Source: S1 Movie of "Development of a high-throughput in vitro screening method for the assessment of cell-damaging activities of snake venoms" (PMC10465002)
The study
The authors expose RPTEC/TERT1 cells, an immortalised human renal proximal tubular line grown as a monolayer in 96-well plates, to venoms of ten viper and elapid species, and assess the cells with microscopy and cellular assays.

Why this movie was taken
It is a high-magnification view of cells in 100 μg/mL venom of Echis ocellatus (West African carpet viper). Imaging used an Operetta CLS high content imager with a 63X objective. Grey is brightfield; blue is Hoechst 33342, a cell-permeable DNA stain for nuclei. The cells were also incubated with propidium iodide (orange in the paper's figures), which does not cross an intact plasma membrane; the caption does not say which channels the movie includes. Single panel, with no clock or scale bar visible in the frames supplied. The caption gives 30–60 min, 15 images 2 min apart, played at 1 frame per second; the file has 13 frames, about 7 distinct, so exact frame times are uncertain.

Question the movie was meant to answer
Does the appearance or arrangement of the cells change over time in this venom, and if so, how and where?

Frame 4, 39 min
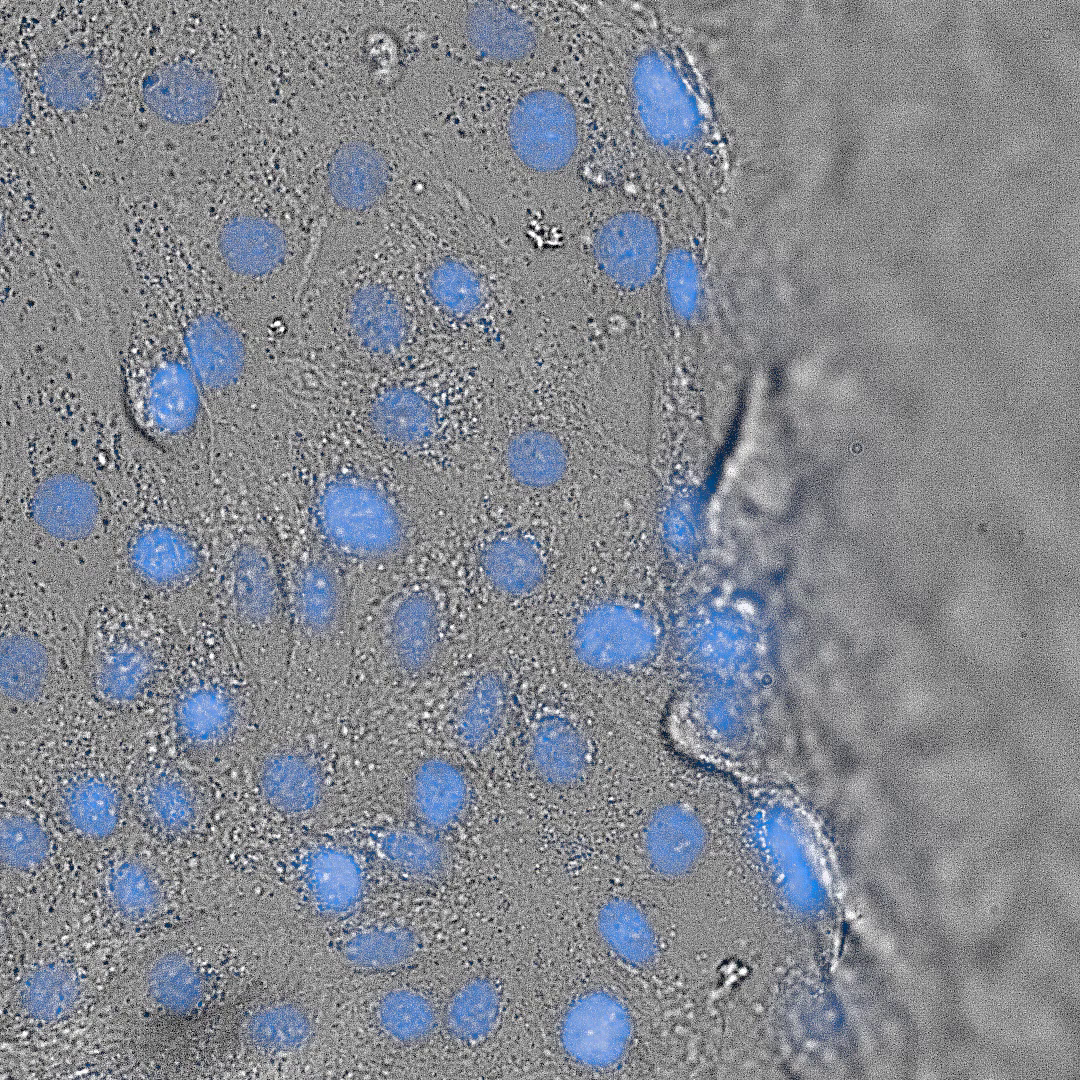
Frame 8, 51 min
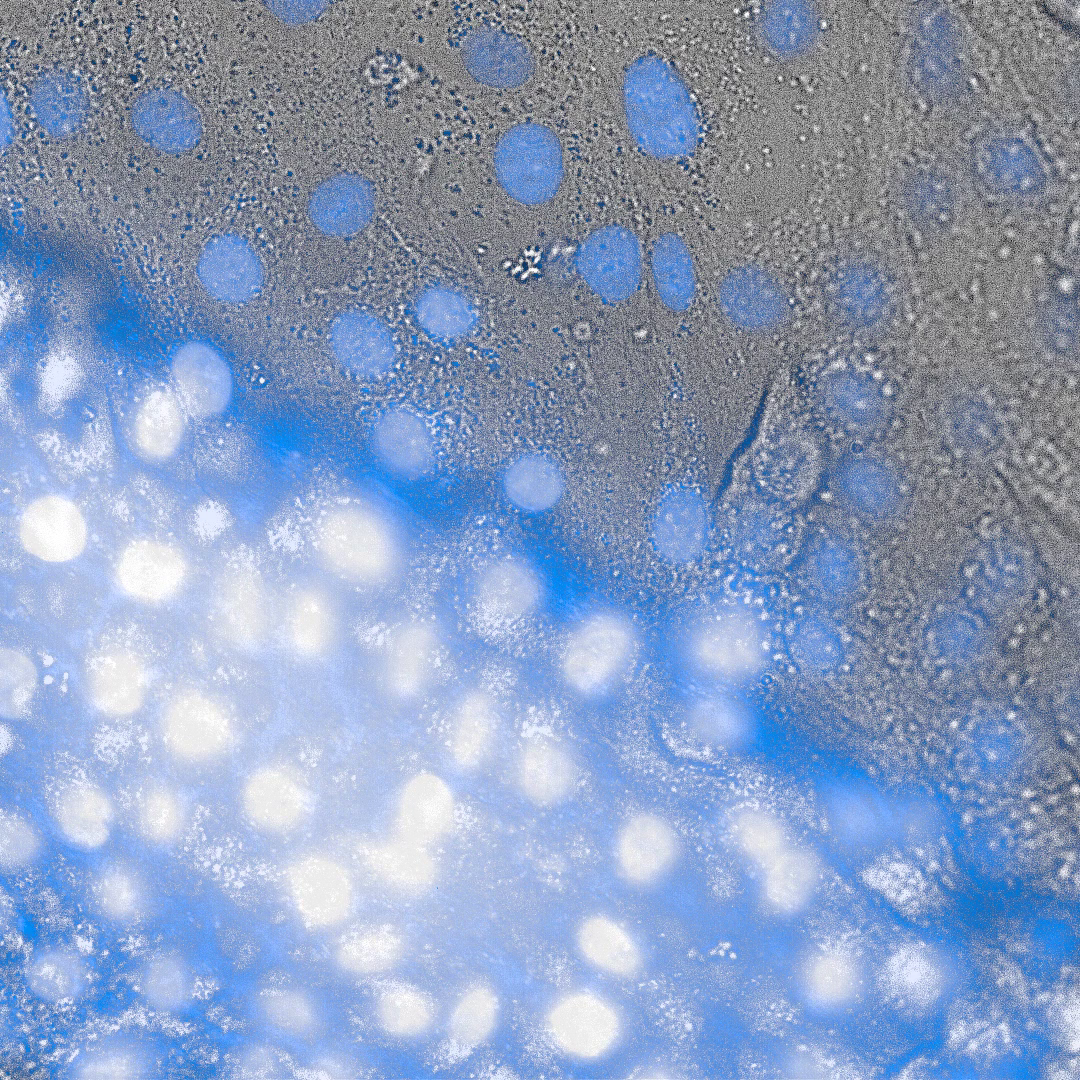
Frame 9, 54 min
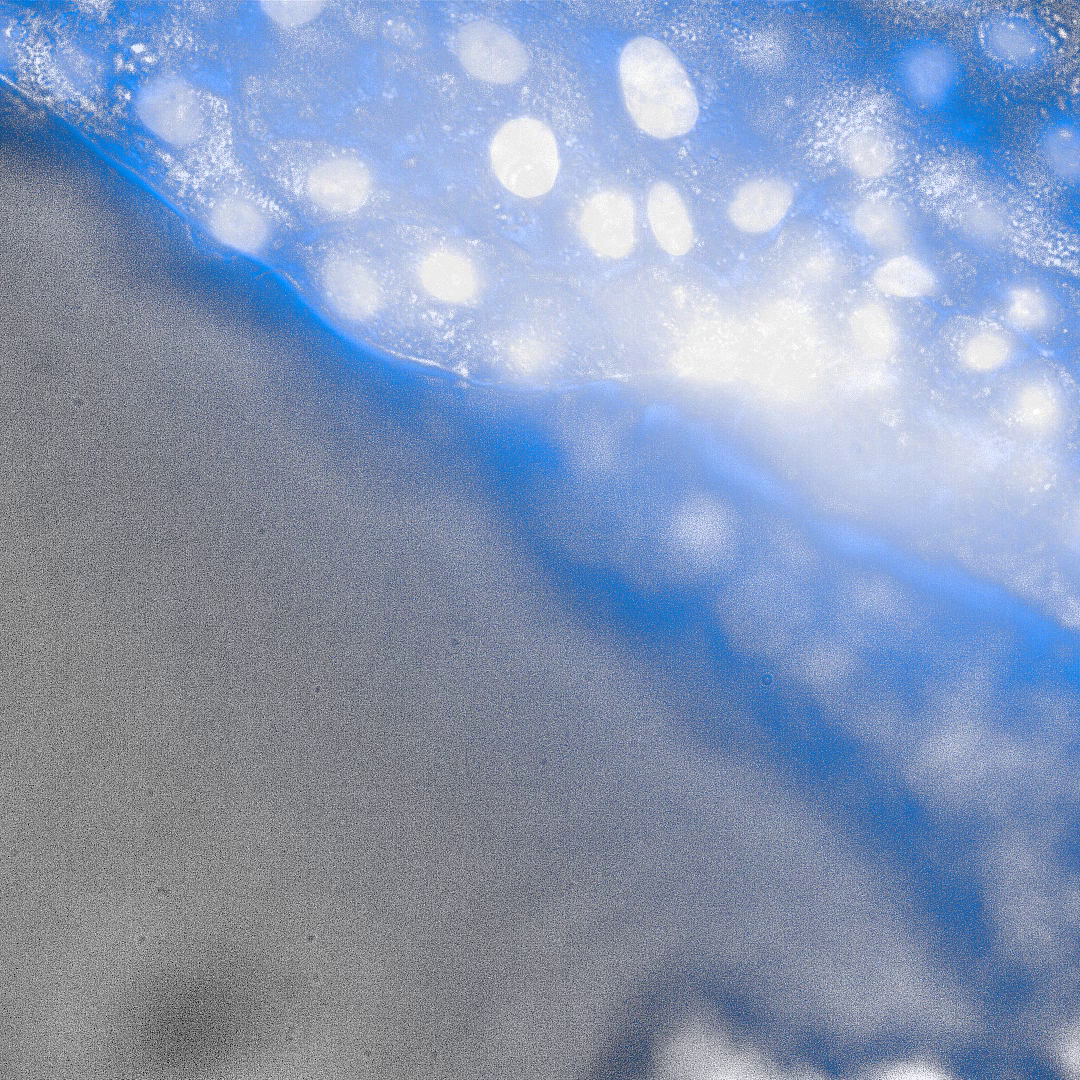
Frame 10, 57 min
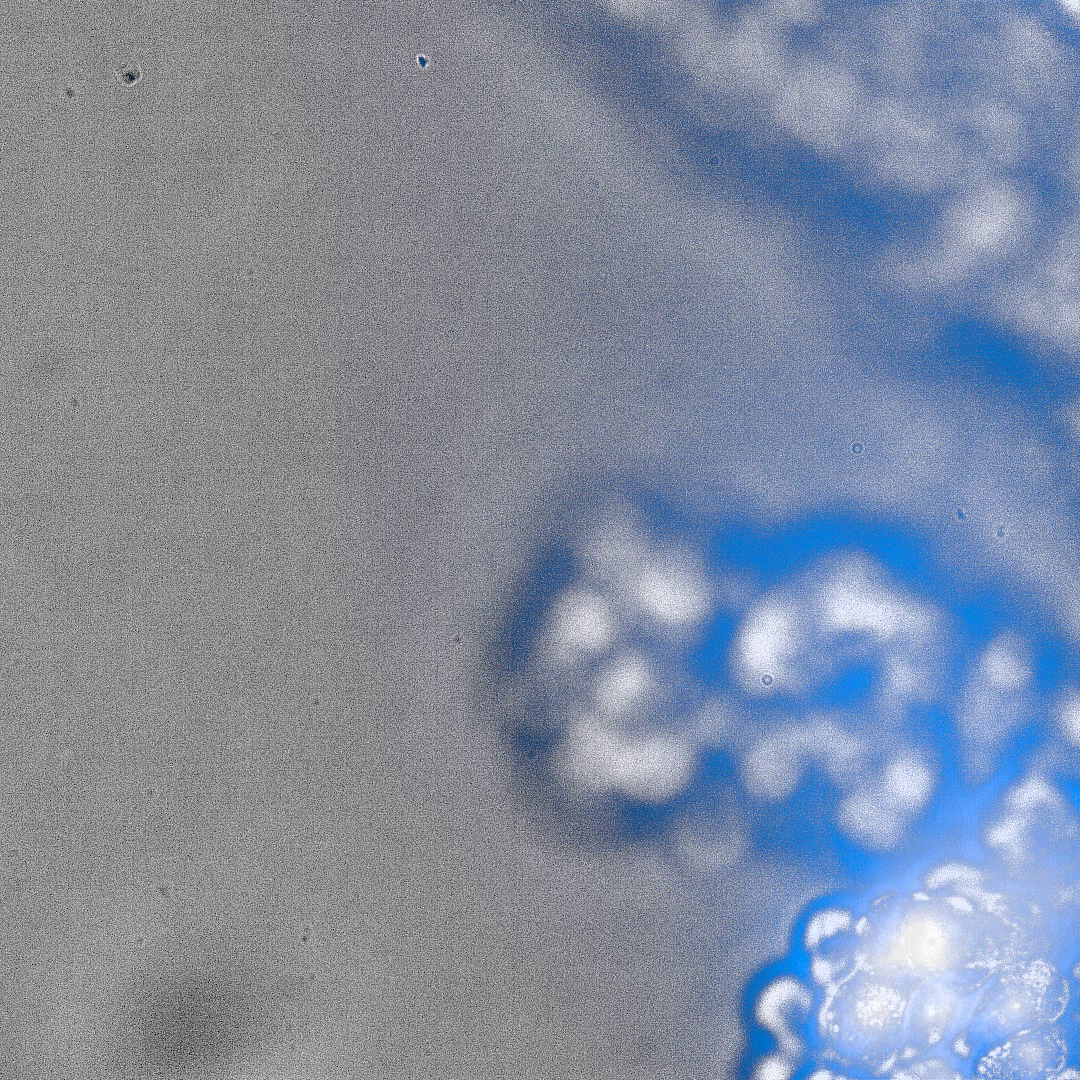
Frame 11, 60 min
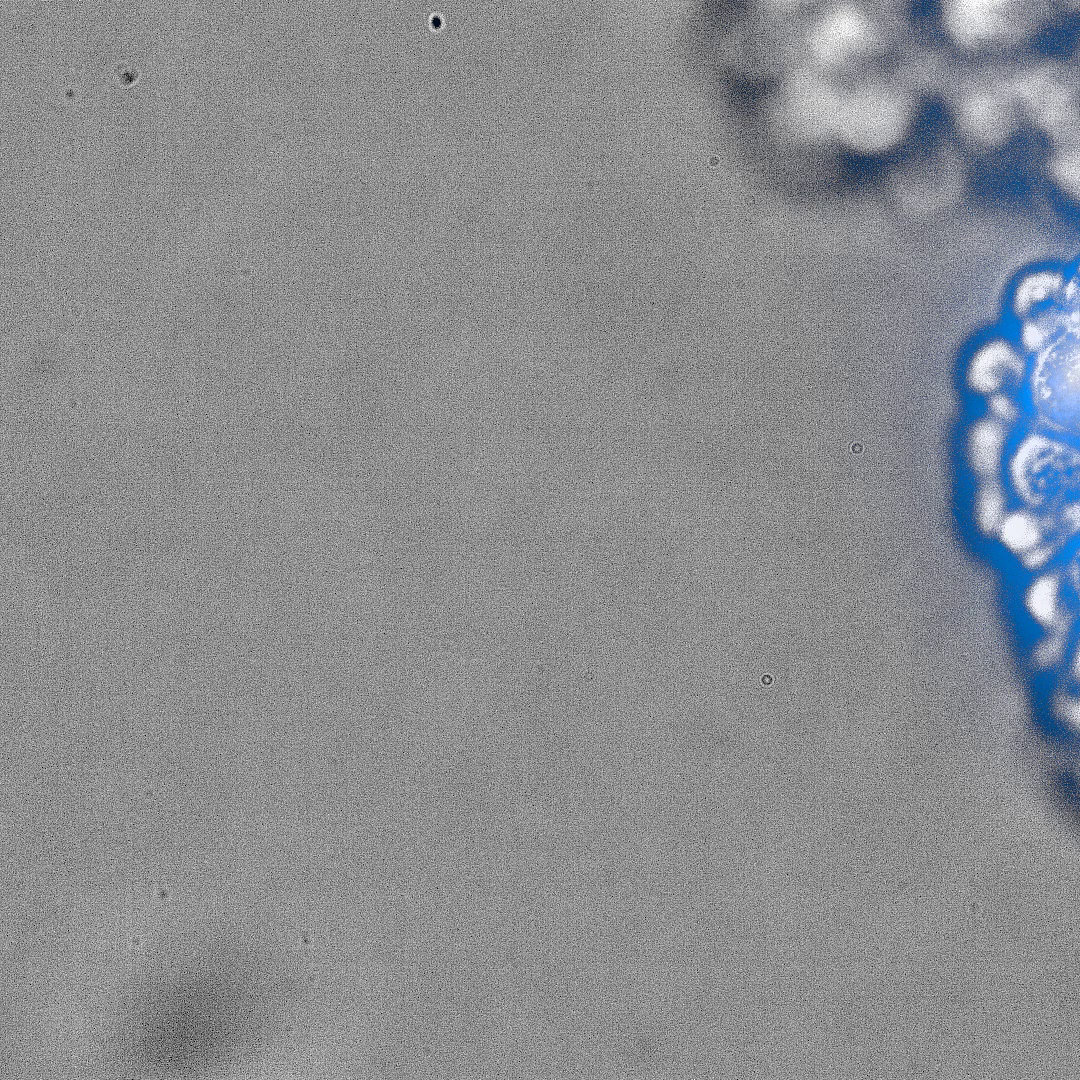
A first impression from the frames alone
Overlying Hoechst signal is brighter than one defocused cell layer should produce. Seen: a haze with an oblique edge saturates the cells beneath it at 51 min, while nuclei just outside it keep about their earlier brightness, so a simple change of display scaling does not explain that frame. By 54 min nuclei that were outside the haze also look saturated. Known: a single layer of stained nuclei spread out by defocus should look dimmer than the same nuclei in focus, and the raised cells beyond the early border gave almost no haze at 30-39 min. Inference: the overlying material is either many layers thick (a rolled or bunched sheet), more strongly stained (permeabilised or condensed nuclei), or coated with released DNA. The notes' simple folded flap explains the edge but not the intensity.

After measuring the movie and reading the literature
Peeling kidney-cell sheet glows, probably from rolling up
In one movie of a kidney-cell layer peeling in carpet viper venom, a bright DNA-stain glow passes over cells still in place, most likely because the loose layer has rolled into thick tissue, as the authors' own figure already shows.

What cannot be settled comes first. The number of layers, the true signal per nucleus and the display's black level need raw data and z-stacks. There is one movie, one event and no untreated control.

The haze itself is real. For seven frames the cell layer sits almost still while its Hoechst signal drifts down; in frame 8 mean blue-minus-red rises about five-fold. Around 26 of 26 nuclei under the band, the surroundings are displayed lighter than that nucleus itself was one frame earlier. Spreading one layer's light evenly should give about 0.2-0.4 of nuclear brightness. When cells in the companion N. mossambica movie lose focus, mean blue is conserved and the peaks fall.

A supporting claim fails. Nuclei outside the band do not keep their brightness: 12 of 12 brighten, by 1.16 to 2.31 times, and 8 of 12 gain contrast, including all six farthest from the edge. From frame 6 to 7 only 3 of 12 gained contrast. I had reported unchanged contrast; that median hid opposite changes. Constant gain fits poorly, since dimmer nuclei gain more, but a saturating display could produce the same pattern. Faint haze lifting the image above a clipped floor is one explanation, a modest display change another. The floor does look clipped, with 85% of pixels over the raised cells exactly zero, so the earlier absence of haze there is weak evidence.

Among the reader's explanations, thickness is best supported, at about 0.80. Frames 9-11 show deep defocused tissue and piled cells. The paper says the monolayer curls, 'resembling a rolled-up sleeve', citing this movie. Fig 3A shows a multicellular roll, bright in Hoechst and nearly blank for propidium iodide at 63x; Fig 3C shows white rolls and a hazy band crossing a 63x field. Permeabilised nuclei or a DNA coat should bind propidium iodide, so both are poor main causes, although some positive cells dot the roll at lower magnification. Fig 4 shows cell area near zero at the top dose while ATP stays much higher, which fits peeling more than killing.

Seen: a bounded haze outranking in-focus nuclei, and thick tissue following it. Inferred: that stacking supplies the light. Untested: why the sheet rolls, and signal per nucleus.

Detached ligament-cell sheets also become more than four cells thick while viable, and kidney epithelial sheets fold from an edge. The authors already describe and picture this roll. What remains is a display-level measurement, with no new biology.

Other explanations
1. Display change alone: 0.08 as sole cause. For: 12 of 12 outside nuclei brighten, 8 of 12 gain contrast. Against: the brightest change has a sharp oblique border, a constant gain does not fit, and the roll is equally bright relative to the flat layer within single panels of Fig 3A. A modest contribution is likely or at least not excluded.
2. Two-layer flap of normally stained cells: 0.06. For: an unknown black point lowers the layers needed. Against: haze outranks nuclei around 26 of 26; Fig 3A shows a roll many cells across.
3. Permeabilised, more strongly stained nuclei: 0.03. Against: PI nearly absent from the 63x roll in Fig 3A and excluded per the text. For: PI-positive cells dot the roll at 10x and 20x. S1 shows no orange, but its PI display is unknown.
4. Compaction, or less bleached tissue entering the field: 0.02 as main cause, possible contributor. Nuclear B-R fell 71 -> 59 over f1-7; bleaching and focus are not separable.
5. Released DNA coat: 0.01. A coat should also bind PI (inference) and the 63x roll is PI-dark; no DNase or extracellular stain was used.

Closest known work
Nearest: PMC10465002 (opened, source): same venom, dose, cells and roll with Hoechst and PI. Left as new: only a display-level measurement of the haze.
PMC8069541 (opened): released ligament-cell sheets shrink and are more than 4 cell diameters thick in section while viable. Differs: other cell type, thermoresponsive release, no venom.
PMC4149355 (opened): MDCK kidney epithelial sheet folds inward from its edge under collagen. Differs: gel-driven, no venom.
PMC9695613 (opened): viper venom on Vero epithelium; words detach, monolayer, sheet, Hoechst not found.
PMC10143632 (not opened, abstract): viper venoms degrade matrix substrates; no cell sheets.

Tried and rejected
Withdrawn: 'contrast outside the band is unchanged'; it was a median of opposite changes, shown by the 12-nucleus rerun with an f6-f7 null. Rejected: inverting the composite to linear Hoechst intensity, because the brightfield blend is unknown. Phase correlation mostly returned zero shift, probably locked to fixed pattern, so nuclei were matched by local search, which seeks bright positions and can itself inflate brightness; the f6-f7 null used the same search and showed no general rise. White-equals-PI was tested by colour and not supported. Searches for venom-peeled sheets and curling monolayers gave no closer case. Not possible: z-stack, raw counts, DNase, untreated control movie.

